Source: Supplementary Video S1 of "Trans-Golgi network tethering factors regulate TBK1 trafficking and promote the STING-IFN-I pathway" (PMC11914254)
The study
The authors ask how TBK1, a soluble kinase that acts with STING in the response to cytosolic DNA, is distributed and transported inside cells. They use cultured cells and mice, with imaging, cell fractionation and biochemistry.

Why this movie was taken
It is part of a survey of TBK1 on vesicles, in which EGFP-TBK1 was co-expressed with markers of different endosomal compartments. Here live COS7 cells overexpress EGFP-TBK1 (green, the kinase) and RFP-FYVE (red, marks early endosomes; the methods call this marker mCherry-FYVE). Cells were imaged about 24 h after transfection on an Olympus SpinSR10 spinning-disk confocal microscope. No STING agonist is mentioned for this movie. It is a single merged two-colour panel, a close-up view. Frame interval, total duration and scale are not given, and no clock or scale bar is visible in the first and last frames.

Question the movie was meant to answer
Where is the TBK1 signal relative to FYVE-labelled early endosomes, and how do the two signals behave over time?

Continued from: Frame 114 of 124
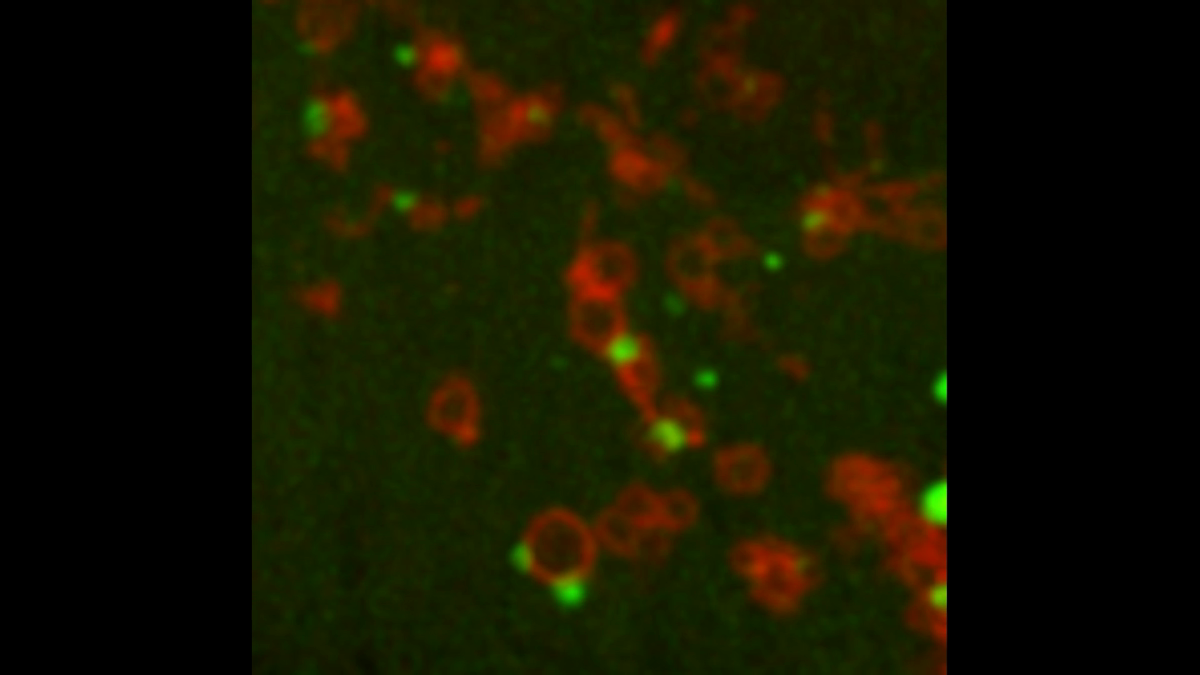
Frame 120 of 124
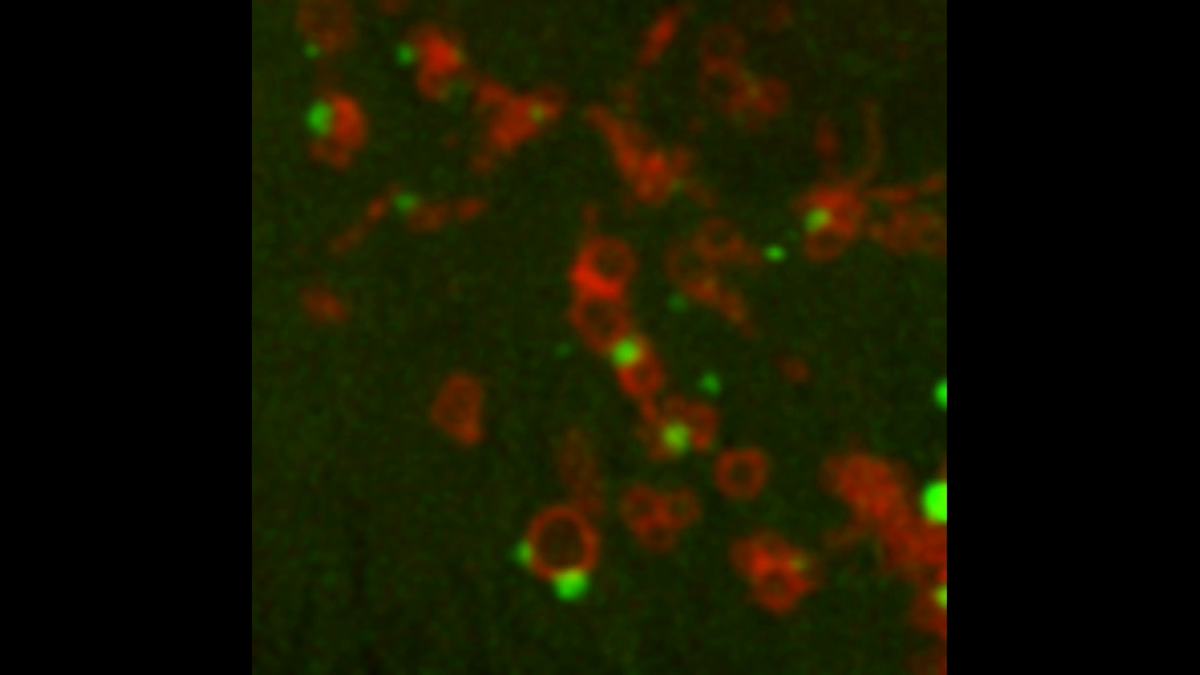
An early endosome without TBK1 appears to leave the large endosome while both TBK1 puncta stay on its rim, all in one recorded step. The faint neighbour that lay against the rim is gone, and an elongated FYVE structure now extends from the rim toward the chain. It is probably the same endosome, pulled by a motor, though a new tubule or membrane entering focus is possible. This fits TBK1 being held at its own sites rather than wherever endosomes touch.

In the chain, the endosome below the junctional punctum rounds up, leaving a narrow FYVE neck toward the TBK1-bearing endosome beneath, which widens toward its neighbour. TBK1 persists on both, but a nearby free punctum and the isolated endosome shift similarly, so this adds little evidence for tethering. The lowest punctum dims, so its earlier brightening was not lasting.

The far-left FYVE strand straightens with TBK1 still at its origin. The most isolated free punctum now meets an arm of the faint network, but docking is unproven.

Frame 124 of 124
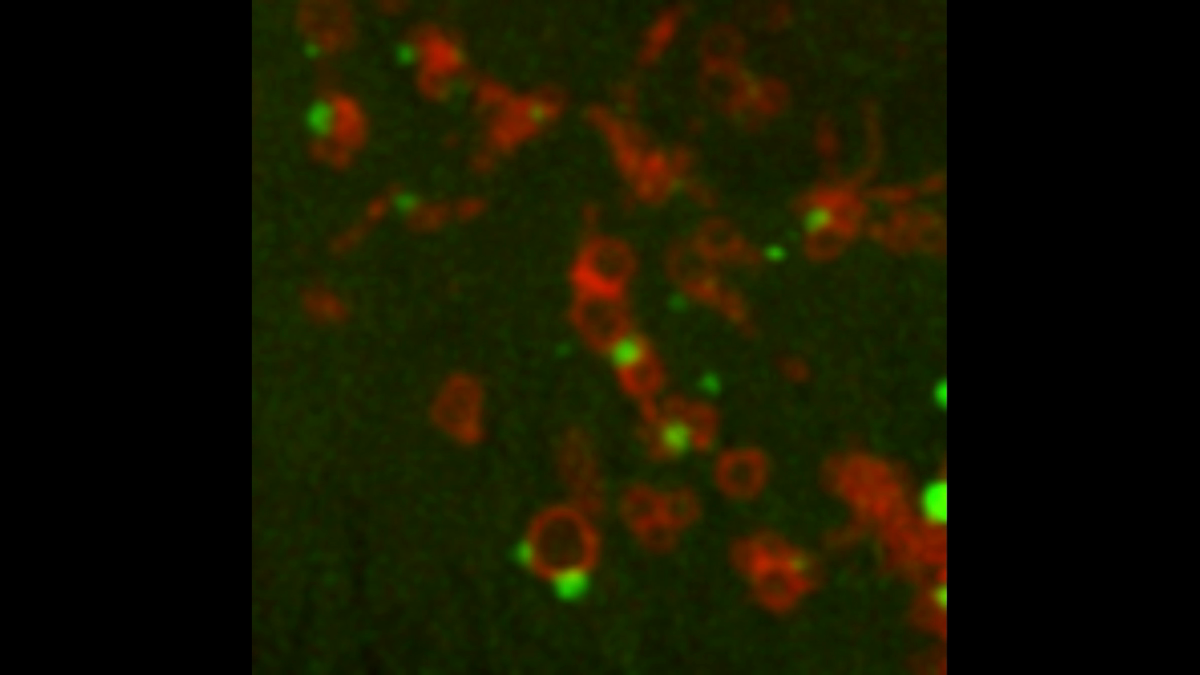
The early endosomes and TBK1 puncta show no change up to the end of the movie. Every FYVE outline, every TBK1 punctum and the grain of the diffuse cytosolic TBK1 match the previous image, so this is again almost certainly the last recorded time point held. It therefore stays unresolved whether the most isolated free punctum has docked on the faint network, and whether the elongated FYVE structure by the large endosome is its departing neighbour.

Over the whole movie, TBK1 keeps to compact puncta touching some endosomes rather than coating FYVE membranes. The clearest support for tethering is the large endosome and the far-left one carrying their puncta while neighbours stayed still or moved the opposite way. Other puncta travelled without FYVE membrane, so TBK1 probably sits on separate vesicles or condensates that attach to endosomes flexibly. The movie cannot tell these apart, identify the tether, or exclude an effect of overexpression.

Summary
Early endosomes sort internalised cargo on membranes rich in PI3P, which the FYVE domain binds. TBK1 is a soluble kinase, so its concentration at particular sites must depend on other molecules. In these COS7 cells, EGFP-TBK1 stays divided between a weak cytosolic pool and compact puncta, many resting against FYVE membranes. The 124 frames hold only 20 different images, so times are frame numbers and no speeds can be given.

Between frames 1 and 33, endosomes shift, reshape and extend tubules, probably pulled by motors, while most adjoining TBK1 puncta keep contact with them. By frame 83, an endosome probably leaves the central chain without the junctional punctum. By frame 108, the large endosome has moved nearly half its diameter with both its puncta, one of them sliding around the rim, and by frame 114 the far-left endosome has moved with its one. Around frame 120, a TBK1-free neighbour appears to leave the large endosome. Free puncta travel without FYVE membrane; one overlaps a small FYVE structure (frames 51 to 70) and then leaves it. I saw no convincing endosome fusion and no spreading of TBK1 around a rim.

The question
The movie answers this partly. The location is fairly clear: TBK1 puncta mostly sit beside FYVE-labelled endosomes, at discrete sites on the rim or between neighbours, with limited overlap (frames 1, 33, 64, 94 and 124). Other puncta are free, and many endosomes carry none. Joint movement is supported best at frames 108 and 114, when neighbours stayed still or moved the opposite way. On the large endosome both puncta stay against the rim in all 20 images, and the brighter one follows its movements closely, which a free punctum beside the chain does not. Attachment is therefore likely, but it is mobile: from frame 95 to 114 the side punctum shifts about 30 degrees around the rim, some of it perhaps through rotation of the endosome. Net displacement from frame 1 to 124 is weaker evidence, because most structures also drift in a shared direction. The movie cannot show whether TBK1 is on vesicles or in condensates, what tethers it, or whether overexpression causes the clustering.

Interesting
First, one TBK1 punctum stays at the junction of two chain endosomes from frame 1 to 124, even after a third neighbour leaves. In the paper's other movie, TBK1 puncta likewise remain near the gap between two FYVE-lined vacuoles. TBK1 may bridge them or simply be trapped. In damaged mitochondria, the adaptor optineurin assembles TBK1 where two membranes meet (PMC10907724), but nothing here reports an adaptor. I am confident the punctum persists, but unsure of its role. Acute TBK1 degradation with endosome tracking would test whether the pair then separates.

Second, at the far left, a punctum stays at or near the origin of a FYVE tubule that repeatedly extends, curls and breaks (frames 33 to 124). TBK1 could mark a tubule-forming or scission site; this is one example, so confidence is low. Co-imaging sorting nexins and counting tubule origins against random rim positions would test it.

Third, the lower punctum on the large endosome looks flattened against the rim (frames 33 and 64) and never merges with its companion. It also loses over a third of its signal during the movie while its companion does not, so bleaching alone does not explain the loss, though focus might. It could be a condensate wetting the membrane or a docked vesicle; confidence is low at this resolution. Correlative electron microscopy and photobleaching of endogenously tagged TBK1 would help distinguish them.

